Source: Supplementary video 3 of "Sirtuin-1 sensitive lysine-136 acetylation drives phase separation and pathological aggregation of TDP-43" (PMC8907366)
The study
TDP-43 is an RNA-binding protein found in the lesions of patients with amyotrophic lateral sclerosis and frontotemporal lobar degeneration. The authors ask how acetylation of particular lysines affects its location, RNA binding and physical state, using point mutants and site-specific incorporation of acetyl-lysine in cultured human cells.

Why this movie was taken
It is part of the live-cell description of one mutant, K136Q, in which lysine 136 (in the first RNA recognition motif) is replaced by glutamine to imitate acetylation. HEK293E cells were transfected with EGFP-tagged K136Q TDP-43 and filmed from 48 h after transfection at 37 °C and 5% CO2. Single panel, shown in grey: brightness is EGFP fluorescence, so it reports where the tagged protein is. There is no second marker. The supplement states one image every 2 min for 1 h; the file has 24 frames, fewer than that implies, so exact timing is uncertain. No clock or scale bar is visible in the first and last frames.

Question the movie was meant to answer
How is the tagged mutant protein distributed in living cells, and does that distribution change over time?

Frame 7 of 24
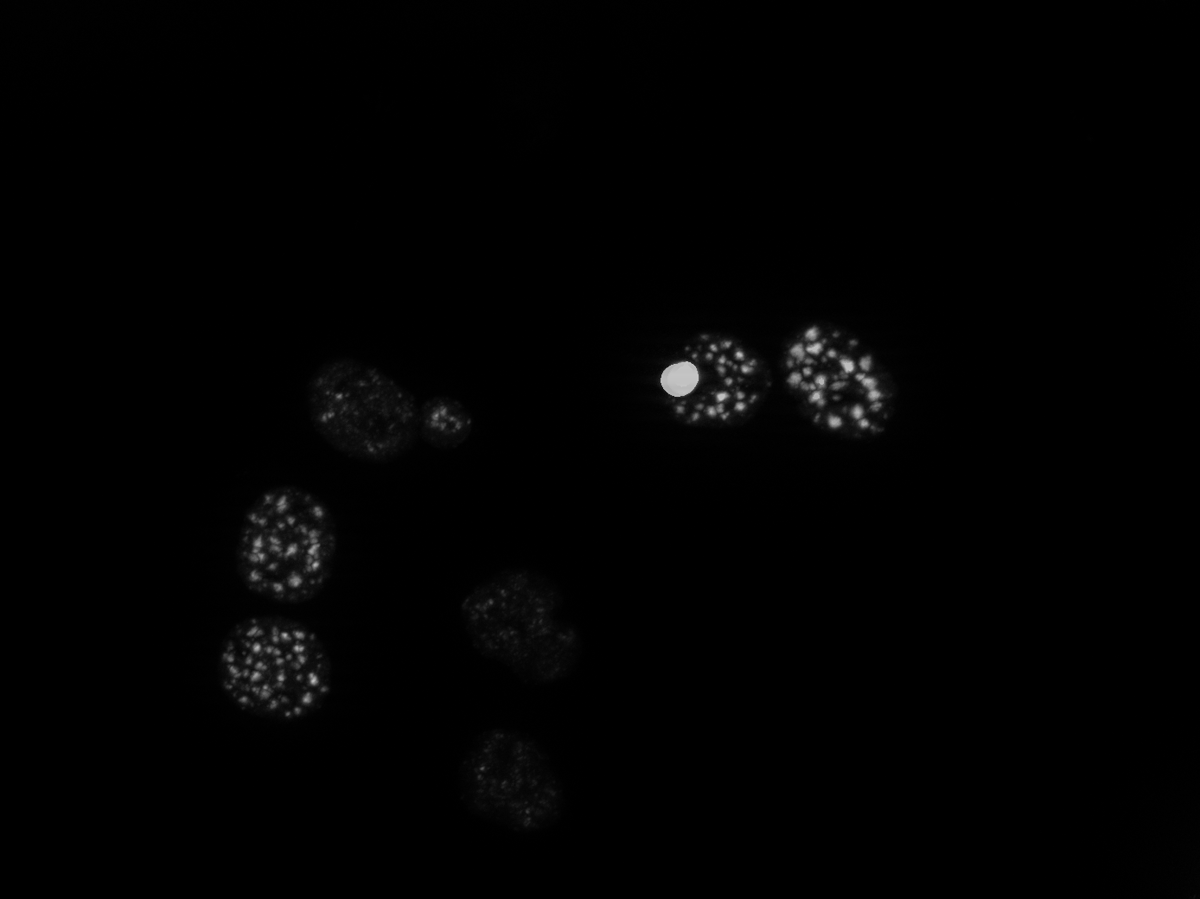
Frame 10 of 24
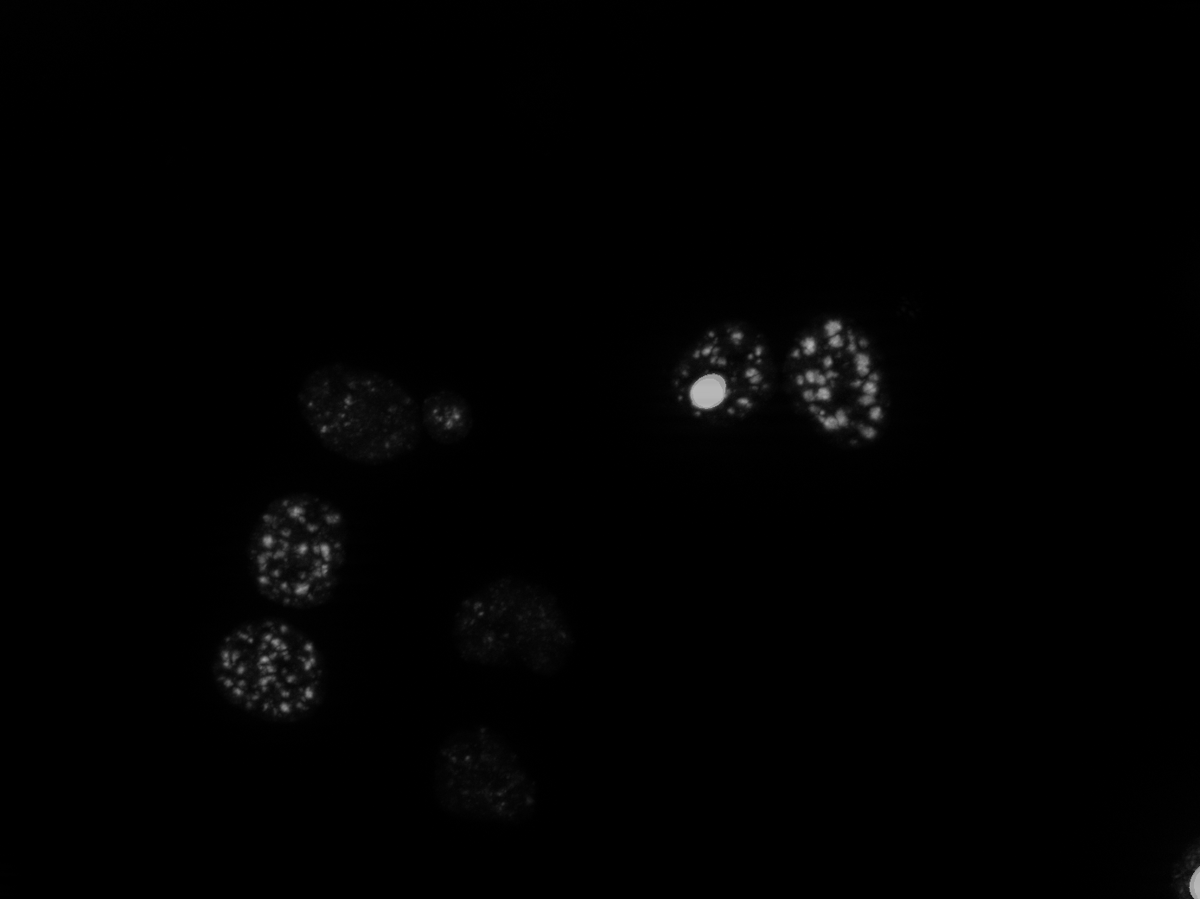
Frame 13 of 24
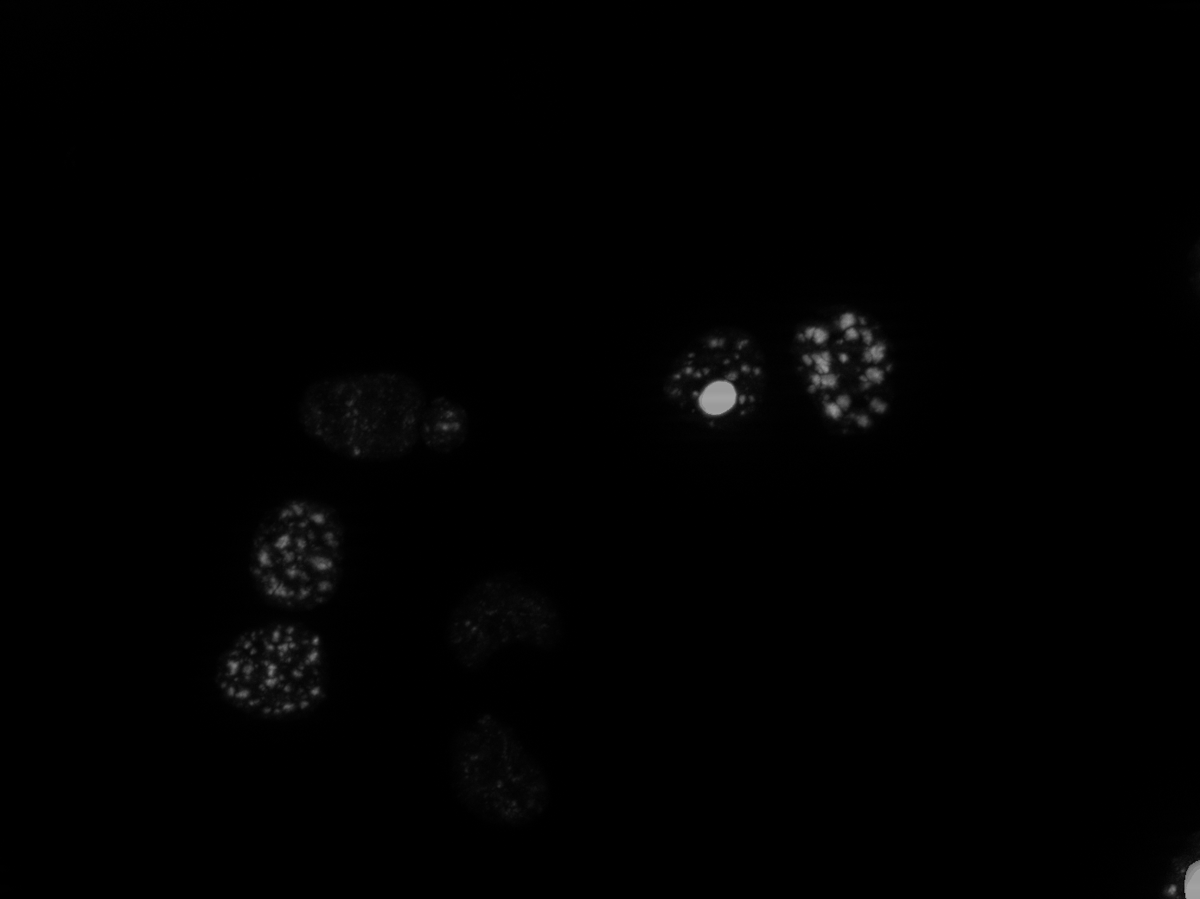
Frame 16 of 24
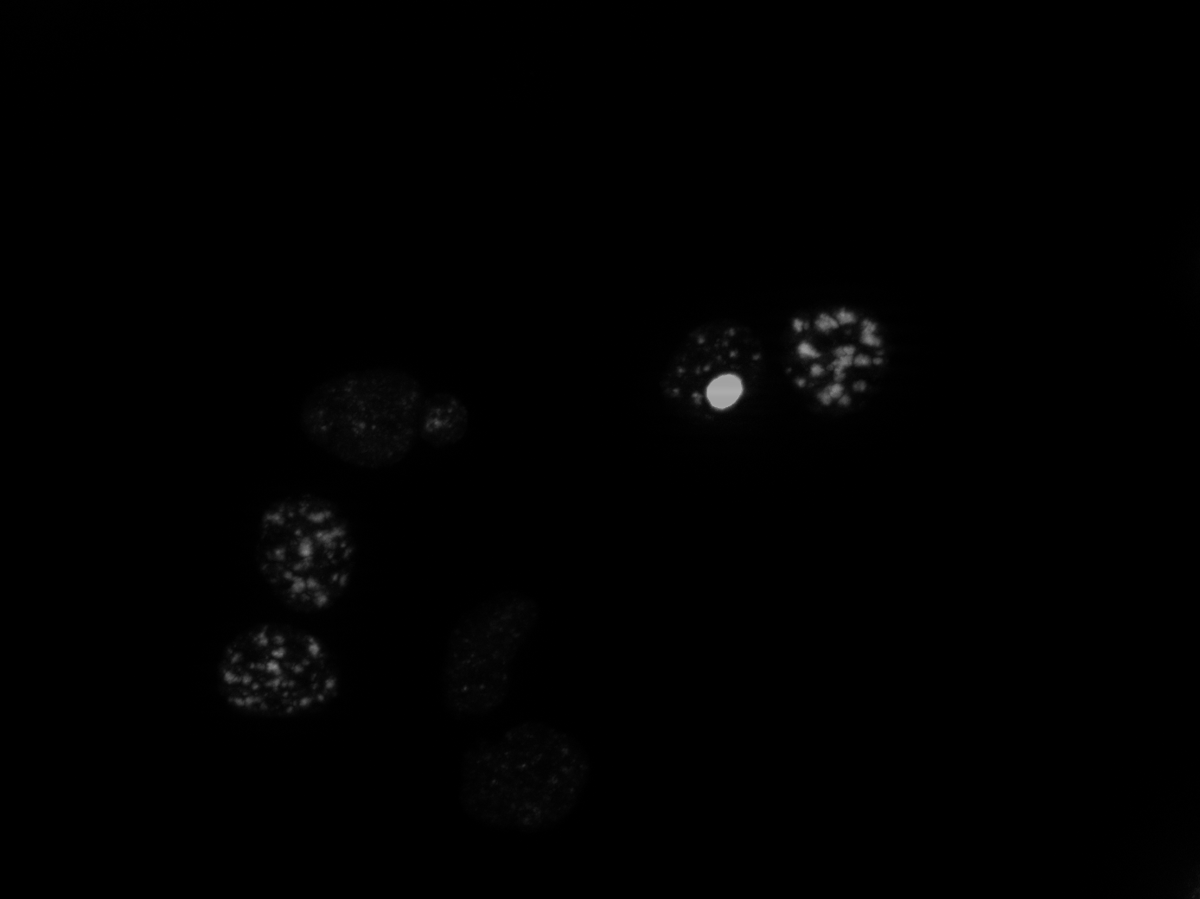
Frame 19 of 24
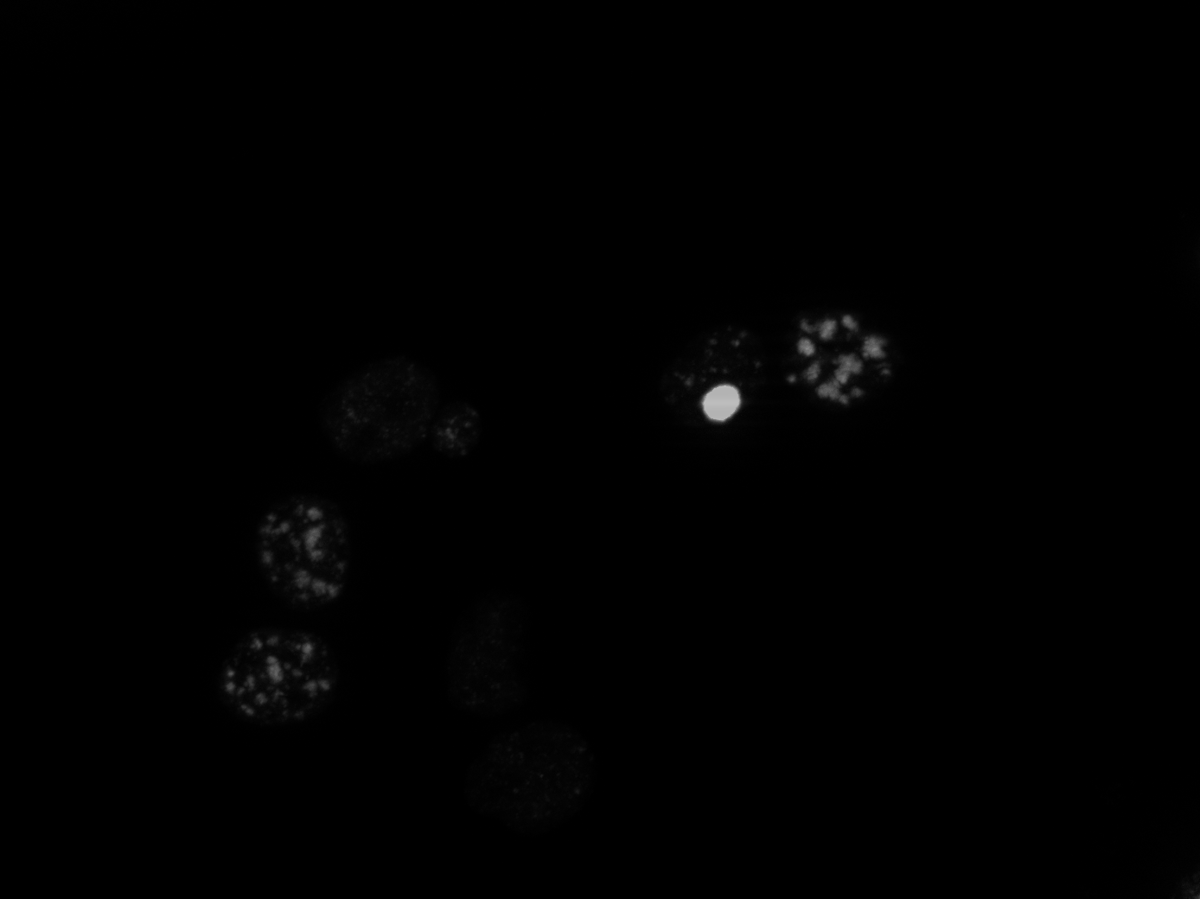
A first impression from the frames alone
Small foci shrink and vanish beside a giant body while foci next door coarsen. Two adjacent nuclei begin with similarly bright small foci and then diverge. Beside the giant body, foci become smaller, fewer and fainter until almost none remain. In the neighbour they become fewer but larger. The earlier notes measured about 6% of the mean signal outside the body remaining, against 16 to 42% in the other large nuclei, so shared bleaching cannot explain the gap. Ostwald-like transfer or capture by a sink would drain small foci into the body without visible fusion, and spread over the body's volume the gain would hardly widen it. Tilting of this nucleus out of focus is the main rival. If the transfer is real, the giant body is an active sink that can clear the nuclear pool within an hour.

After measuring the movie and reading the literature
Droplets fade beside one giant TDP-43 body
In the one living cell nucleus seen with a giant clump of mutant TDP-43, the protein outside the clump faded about four times more than in five neighbouring nuclei and its small droplets shrank, but the clump is too bright in the recording to show whether it took up the lost protein.

What cannot be tested comes first: this movie cannot show whether the giant body takes up protein, because the body is clipped, only one plane was filmed, and only one nucleus with a giant body is in view.

Mutant K136Q TDP-43 gathers into nuclear droplets. One nucleus (G) also carries a round body about 4 µm wide by the paper's scale bar. The first reader noticed that small foci in G fade while those of its neighbour (N) coarsen.

The observation holds for 1 of 1 body-bearing nuclei. Outside the body G keeps 8% of its early signal, against 25-39% in five of five others. All fade together until about frame 7; then G's loss rate doubles and theirs does not, so shared bleaching is not enough. G's foci become fewer and smaller; in three of three bright nuclei without a visible body they become fewer and larger. Dimming frame 1 twelvefold leaves all 23 foci at nearly the same size, and blur enlarges them. G's outline keeps its size and its last foci stay sharp, so tilt out of focus is less likely, though the fast phase starts as the body swings over the nucleus.

Some results go the other way. Focus contrast also drops in both dim nuclei, which have no visible body, so fading foci are not unique to G; the excess total loss is. In video 2, two nuclei without a giant body lose 82-88% of their signal. The body's area does not grow and its edge softens. No lasting depletion zone surrounds it.

A sink explanation fits the joint fall of foci and dilute signal and the paper's FRAP, where small foci are half mobile and large ones nearly immobile. The body's outline also fails to retreat as bleaching would predict, a weak hint. Export, degradation or a failing cell remain possible. I put transfer at about 45%.

The paper shows this nucleus in Fig. 5d, frames 1-3, as granules fusing with the body, and does not describe the later clearing in the parts I read. The nearest known result is sequestration of free nuclear TDP-43 by mutant assemblies (PMC10023653). What is left as new is droplet shrinkage around one giant body in real time, in a single cell; my searches covered open abstracts only. Unsaturated 3D imaging with photoactivated foci would decide it.

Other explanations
1. Tilt or focus: droplet-rich volume leaves the section. For: onset coincides with the body moving over the nucleus (frames 7-10), body edge softens, single plane. Against: outline area steady, residual foci sharp, no recovery in 15 frames, other nuclei rotate and deform without this loss. About 20%.
2. Shared bleaching: real and large but leaves 25-39% in 5 of 5 other nuclei, against 8%. As sole cause under 3%.
3. Cell-specific loss (export, degradation, halted synthesis, failing cell) unrelated to the body. For: video 2 nuclei lose 82-88% with no giant body, though in another recording with its own bleaching, and those cells round up. No marker tests it. About 20%.
4. Direct fusion of foci with the body: shown in frames 1-3. Could contribute later, since individual foci were not tracked. About 10%.
5. Processing artefact of a clipped body: N shares image rows and is spared; the body is already clipped when loss is slow. About 5%.
6. Coarsening in N, A, B as blur: foci in C, E and G stay narrow, so field-wide blur is unlikely; blur of individual nuclei is not excluded.

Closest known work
NEAREST, opened in part: PMC10023653 (Keating 2023). RNA-binding-ablated and acetyl-mimic TDP-43 assemblies sequester and deplete free normal nuclear TDP-43; over 97% of nuclear inclusions recruit it. Same sink principle. Left as new: visible small droplets of the same mutant shrinking around one giant body within an hour; one cell, transfer untested.
PMC8907366 (source, opened): same nucleus, fusion to the body and size-dependent mobility; not the later loss.
PMC8368079 (opened in part): huntingtin inclusions in yeast grow by colliding with and absorbing small particles; other protein, cytoplasm.
PMC13553071 (opened in part): 2KQ TDP-43 droplets exchange with the nucleoplasm and become fewer and larger under drugs, like N, A and B; no giant sink.
PMC11109982 (opened in part): zebrafish nuclear TDP-43 condensates fuse and split; no dissolution beside an inclusion in the passages read.

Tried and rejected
Body brightness as evidence of gain: rejected, clipped; its rise at frames 15-20 may be a clipping or sectioning artefact. Frame-wide rescaling as cause of that rise: plateau jitter uncorrelated with the other nuclei (-0.04). First body segmentation failed, replaced. Top-hat focus counts merged foci and carry a grey-level floor; replaced for the bright nuclei by per-peak measurement with dimming and blur controls, which was not run on the dim nuclei C and E. Near/far gradient: no persistent depletion zone. A second giant body at the lower right corner is mostly out of frame, so unusable. First crop missed the cells. Individual foci were not tracked.

